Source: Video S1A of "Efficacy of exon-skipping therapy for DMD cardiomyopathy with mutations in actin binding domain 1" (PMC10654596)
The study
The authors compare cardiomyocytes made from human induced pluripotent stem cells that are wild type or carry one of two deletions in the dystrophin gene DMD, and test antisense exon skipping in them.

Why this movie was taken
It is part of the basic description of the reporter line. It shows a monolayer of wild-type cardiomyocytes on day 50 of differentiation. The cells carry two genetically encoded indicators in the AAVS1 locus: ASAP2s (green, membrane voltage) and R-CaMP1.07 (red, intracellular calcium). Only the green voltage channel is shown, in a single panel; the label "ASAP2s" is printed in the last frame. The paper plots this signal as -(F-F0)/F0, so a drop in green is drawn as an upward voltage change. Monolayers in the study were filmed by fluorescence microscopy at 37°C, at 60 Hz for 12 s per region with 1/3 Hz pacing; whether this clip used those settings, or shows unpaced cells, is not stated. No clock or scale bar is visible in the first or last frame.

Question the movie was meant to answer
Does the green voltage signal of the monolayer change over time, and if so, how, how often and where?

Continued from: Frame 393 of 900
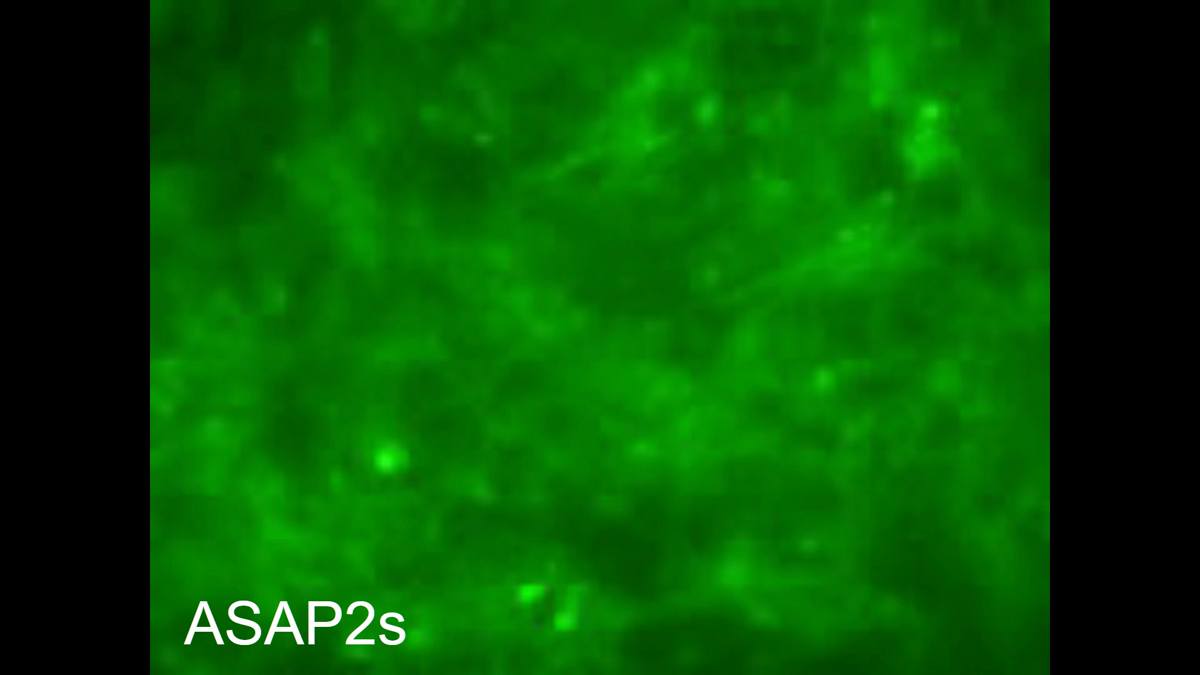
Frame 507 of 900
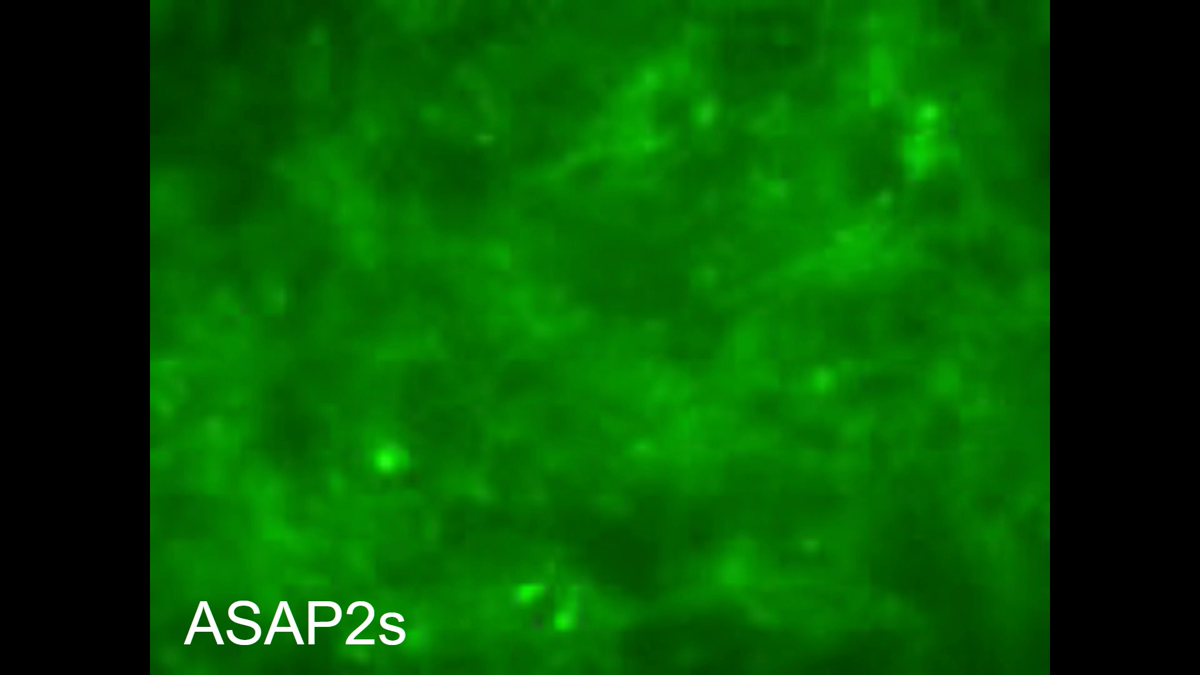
The wild-type sheet relaxes from its second contraction and then rests between beats. The clumps and patches, and to a lesser degree the isolated spot, slide back to their resting positions mostly between about frames 412 and 440. Relaxation therefore comes some 75–100 frames after the upstroke, about twice as late as repolarization, just as after the first beat. Calcium is probably being returned to the sarcoplasmic reticulum over this time.

ASAP2s shows no shared dimming and no region drifting ahead of the others from frame 393 to 507. It sinks by only about 0.6%, as in the previous rest. Another depolarization of about 40 frames would have been noticed; a brief or small one could be missed. Inward-rectifier potassium current is probably holding the membrane near rest while sodium and calcium channels become available again.

The silence fits the first 202-frame interval, so frame 540 remains the test of regularity.

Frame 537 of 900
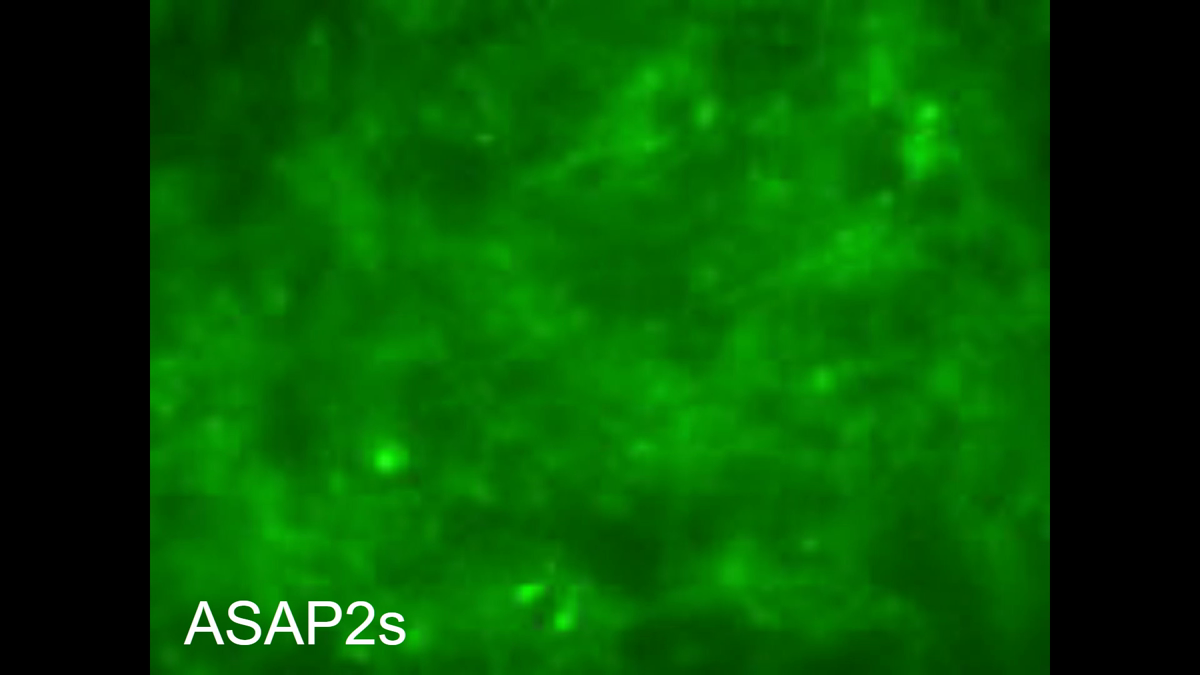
The wild-type sheet is still in the quiet phase, just short of the predicted third beat. ASAP2s stays nearly level across the monolayer from frame 507 to 537, and frame 537 is still at the resting level, so no upstroke has begun.

No region dims progressively ahead of the others, so there is still no visible local pacemaker. The very slow, sheet-wide sinking of the signal continues from the earlier rest. It partly reversed after the first beat, so bleaching alone does not explain it; slow diastolic depolarization or a slow sensor response could add to it. The patches hold their relaxed positions. The cells have now stayed quiet for nearly 160 frames since the second repolarization, about as long as before that beat. This fits a steady rhythm, but only an upstroke near frame 540 would confirm it.

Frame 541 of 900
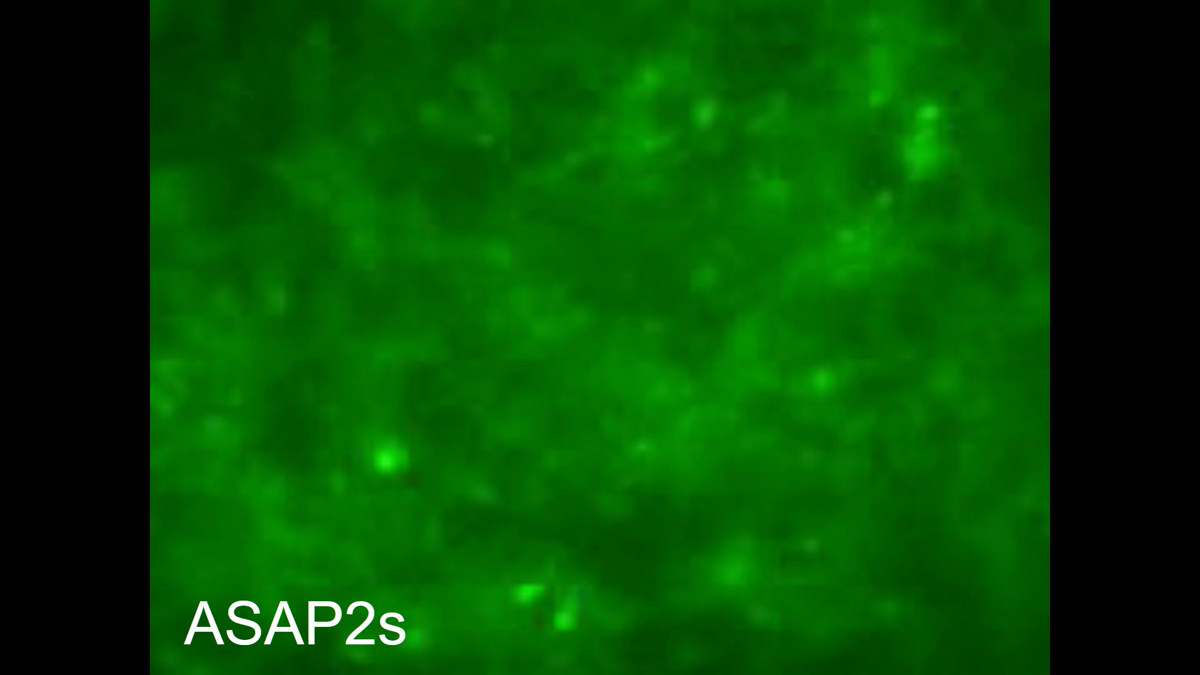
The wild-type sheet fires its third action potential, on time. ASAP2s is at rest at frame 537, slightly down at 539 and more than 80% of the way down by 541 across the whole monolayer, while the isolated bright spot hardly changes. About 70% of the drop falls within two frames. Such speed fits regenerative sodium current, probably followed by L-type calcium current, though the frame interval and the sensor's own response limit what can be seen.

All regions reach half their drop within less than a frame of each other, so any wave crosses this field within about one frame, consistent with strong gap-junction coupling.

The second interval, about 202 frames, matches the first. Such regularity suits captured pacing, but a stable spontaneous pacemaker could do the same. The next upstroke should come near frame 742.

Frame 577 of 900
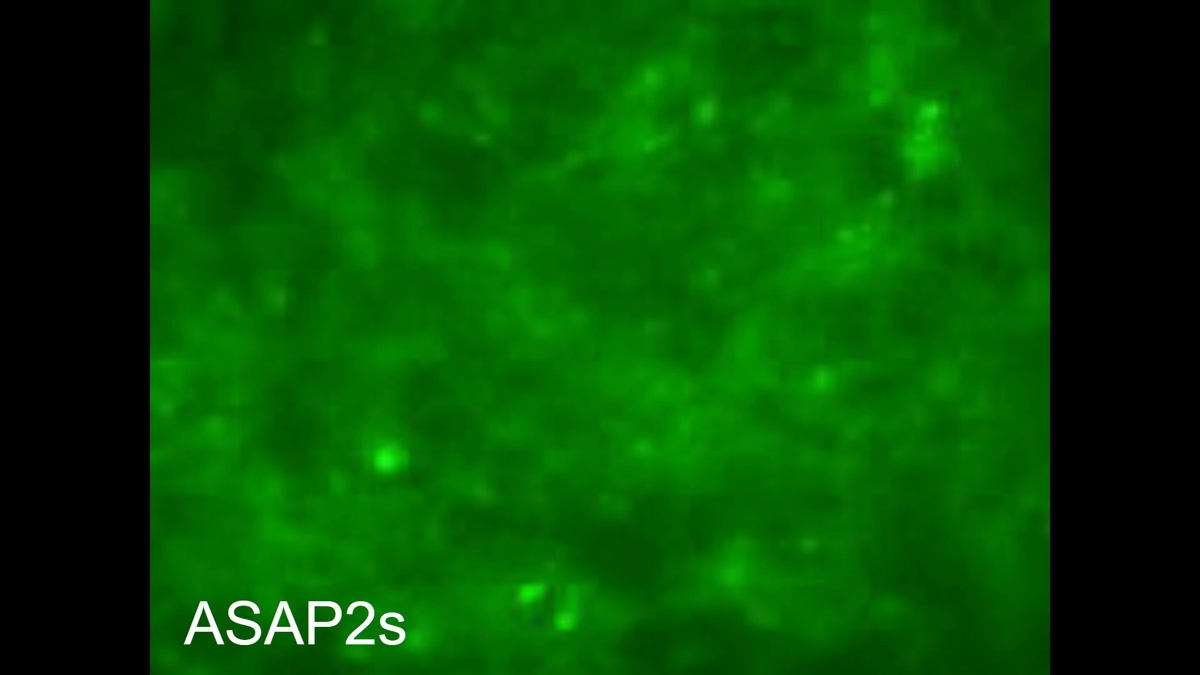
The wild-type sheet passes through the plateau of its third action potential and is well into repolarization. ASAP2s is lowest near frames 545–555, slopes slowly upward to about one seventh recovered at 571, then speeds up and is about 40% recovered by frame 577. Half recovery is about 38 frames after the upstroke, as in the first two beats, so plateau length is again reproducible. That suggests calcium current inactivation and delayed-rectifier activation run on much the same schedule in each beat, as a steady rhythm would allow. No region clearly repolarizes first.

The sheet is contracted once more. The clumps and patches move over about 20 frames after the upstroke and remain displaced at frame 577, as they did late in the first two plateaus. Calcium entry and release probably drive this contraction.

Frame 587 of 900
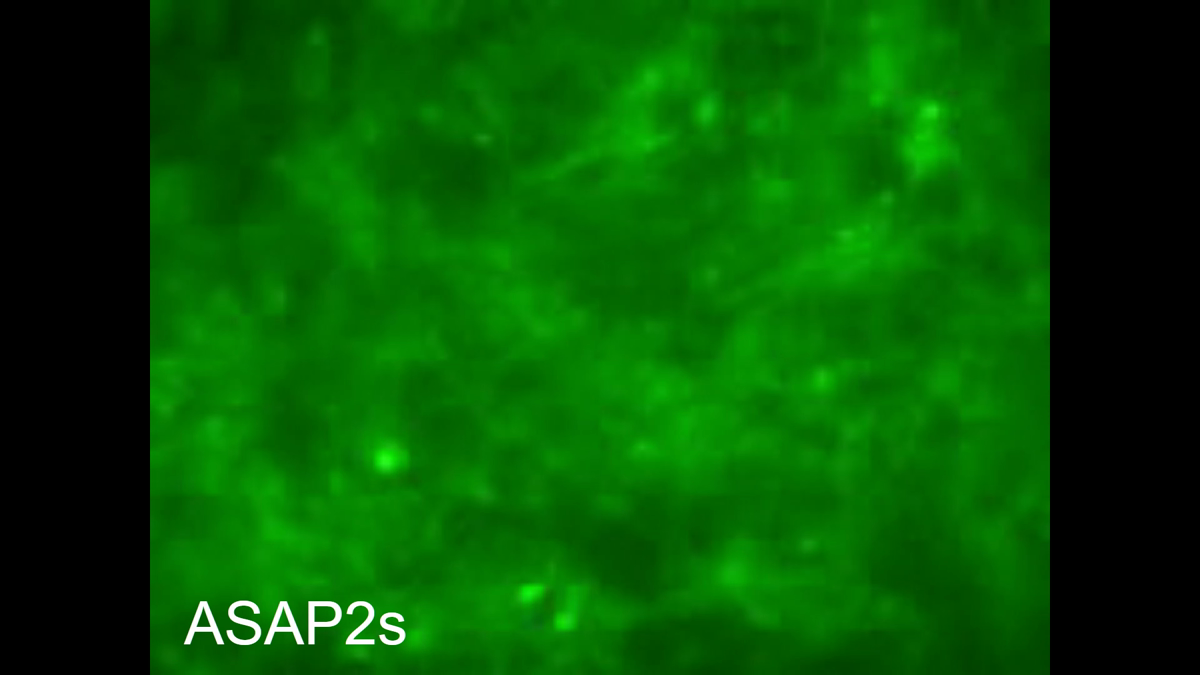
The wild-type sheet completes repolarization of its third action potential. ASAP2s brightens across the monolayer from about 40% recovered at frame 577 to over 85% at 583, and is back at its pre-beat level by 587. The elongated patches regain contrast while the isolated bright spot hardly changes, which again favours membrane voltage over illumination. No region clearly recovers first.

Recovery reaches half at about 38 frames and 90% at about 44 frames after the upstroke, nearly the same as in the earlier beats. Three similar plateaus in a row show stable action potential timing. Delayed-rectifier potassium current has probably overtaken the fading L-type calcium current on schedule, with inward-rectifier current now pulling the membrane back toward rest. The main recovery again takes several frames, longer than the upstroke, as expected when slower channel gating ends the beat.

The cells have not yet relaxed: clumps and patches are still displaced at frame 587 with the voltage already at rest. Mechanical relaxation should follow, as it did after the first two beats.

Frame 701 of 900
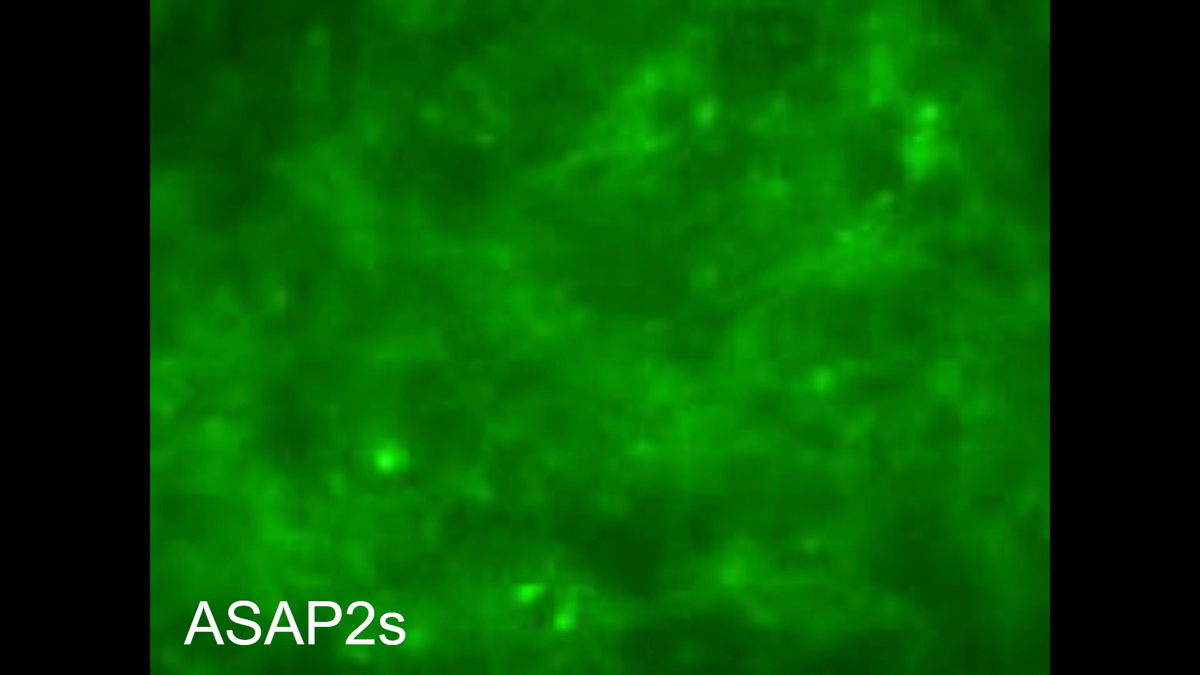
The wild-type sheet relaxes from its third contraction and is resting again. The clumps and patches slide back mostly between about frames 615 and 645, some 75–105 frames after the upstroke, and then hold still. The third repeat of this lag shows that mechanical relaxation reliably follows repolarization by some 40–60 frames. Slow calcium removal is the likely cause, with elastic recoil helping.

ASAP2s shows no shared dimming and no region drifting ahead from frame 587 to 701. It briefly tops its pre-beat level near frame 595, then sinks slowly by about 0.4%, as in the earlier rests. A second plateau of the usual length would have been caught, though a brief or small afterdepolarization could be missed. Inward-rectifier potassium current probably holds the membrane near rest while sodium and calcium channels become available for the next upstroke.

The rest so far fits the 202-frame rhythm, with the next upstroke still due near frame 742.

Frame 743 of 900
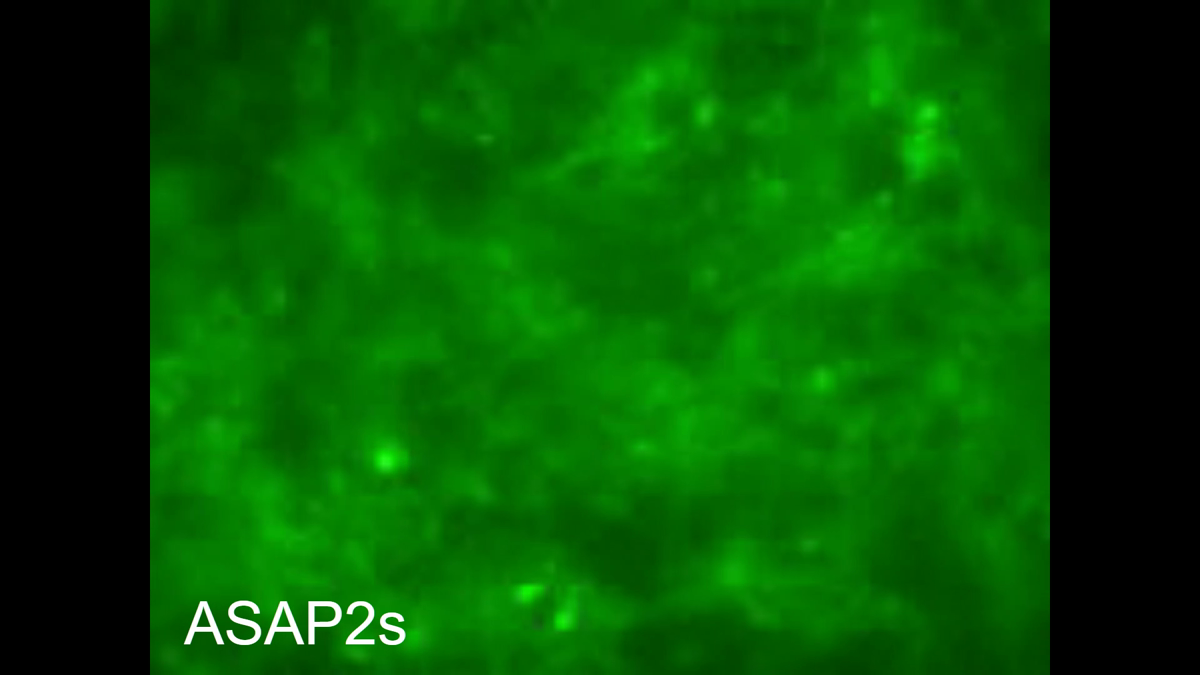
The wild-type sheet is still at rest, although the fourth action potential is now due. ASAP2s stays level across the monolayer from frame 701 through 743, apart from the same very slow sinking seen in earlier rests, and the elongated patches keep their resting brightness. By frame 743 the quiet phase has run just past the 742 predicted from the first two intervals.

That is too short an overrun to call a missed beat. It hints that the third interval will be slightly longer than 202 frames, which a spontaneous pacemaker could easily do but a strict stimulator should not. No region dims ahead of the rest, so no local pacemaker or incoming wave is visible. The patches hold their relaxed positions. Sodium and calcium channels have had time to recover, so the membrane is probably close to its next upstroke.

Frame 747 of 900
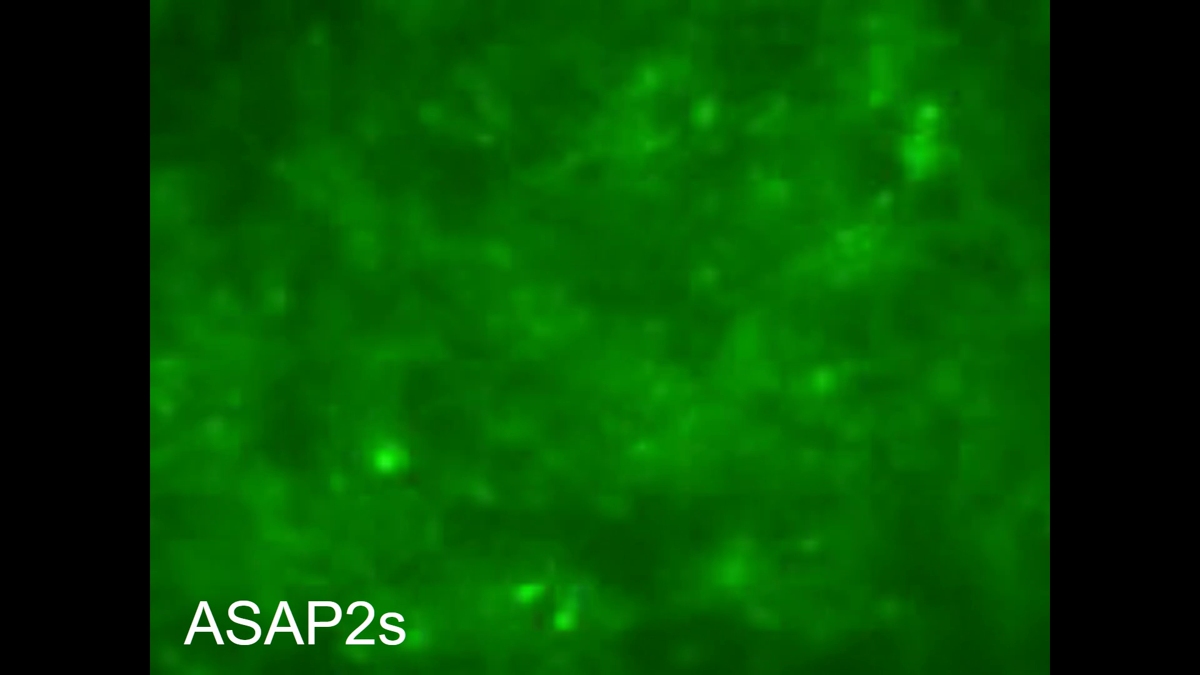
The wild-type sheet fires its fourth action potential. ASAP2s is at rest at frame 743, about a fifth of the way down at 745 and over 80% down at 747 across the whole monolayer, including the elongated patches and large clumps. The isolated bright spot stays bright, so membrane depolarization again fits better than a loss of illumination.

The upstroke is half complete at about frame 746, which makes the third interval about 206 frames, three to four frames longer than the first two. Beat shape is otherwise so constant that this small stretch probably belongs to the rhythm itself. It leans toward a spontaneous pacemaker over strict pacing, though a change in capture delay or uneven frame timing could also cause it. Sodium current probably drives this fast phase, with L-type calcium current now taking over to sustain the plateau. No region clearly leads, and the features have hardly moved, so contraction is not evident yet. Half recovery should come near frame 784.

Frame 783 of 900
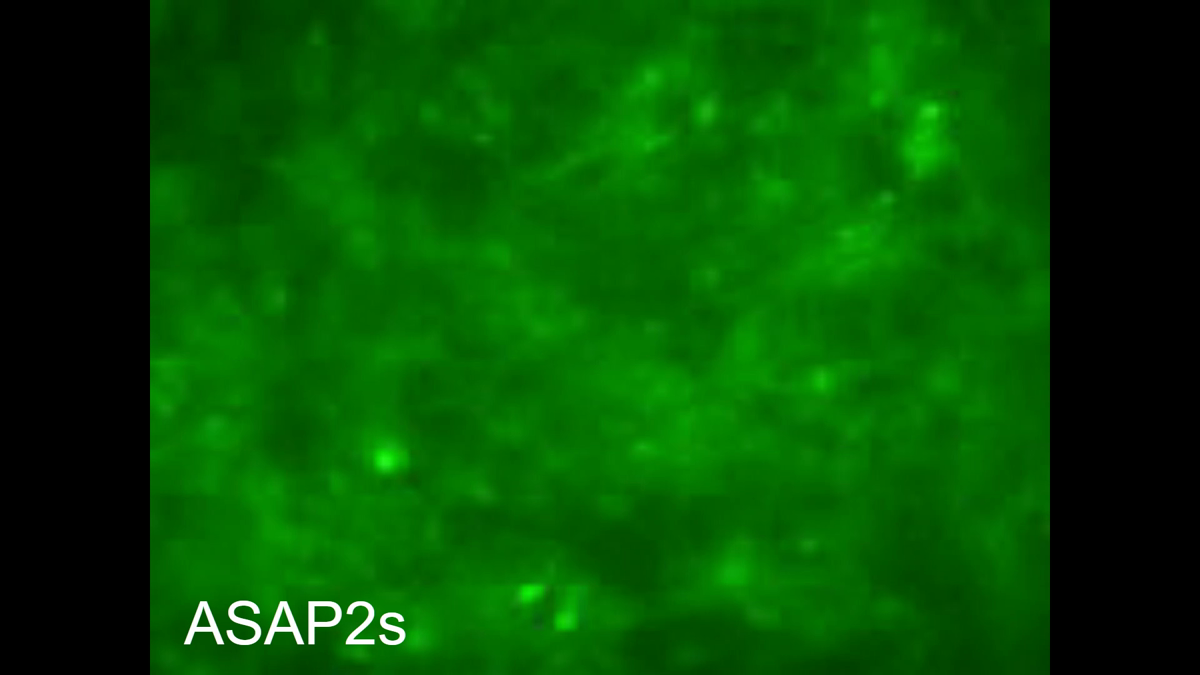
The wild-type sheet passes through its fourth plateau and repolarizes on schedule. ASAP2s is lowest near frames 750–757, slopes gently up to about 15% recovered at 777, then speeds up to more than 40% recovered by 783, especially in the elongated patches. The isolated bright spot barely changes, so recovering membrane voltage fits better than brighter illumination. Half recovery comes about 38 frames after the upstroke, as in the earlier beats, so delayed-rectifier potassium current is probably overtaking fading L-type calcium current with much the same timing each cycle. No region clearly recovers first.

The sheet contracts for the fourth time. The clumps and patches shift over about 20 frames after the upstroke and are still displaced at frame 783, by much the same amounts as before. Each action potential therefore couples to a contraction, with calcium entry and release the likely link.

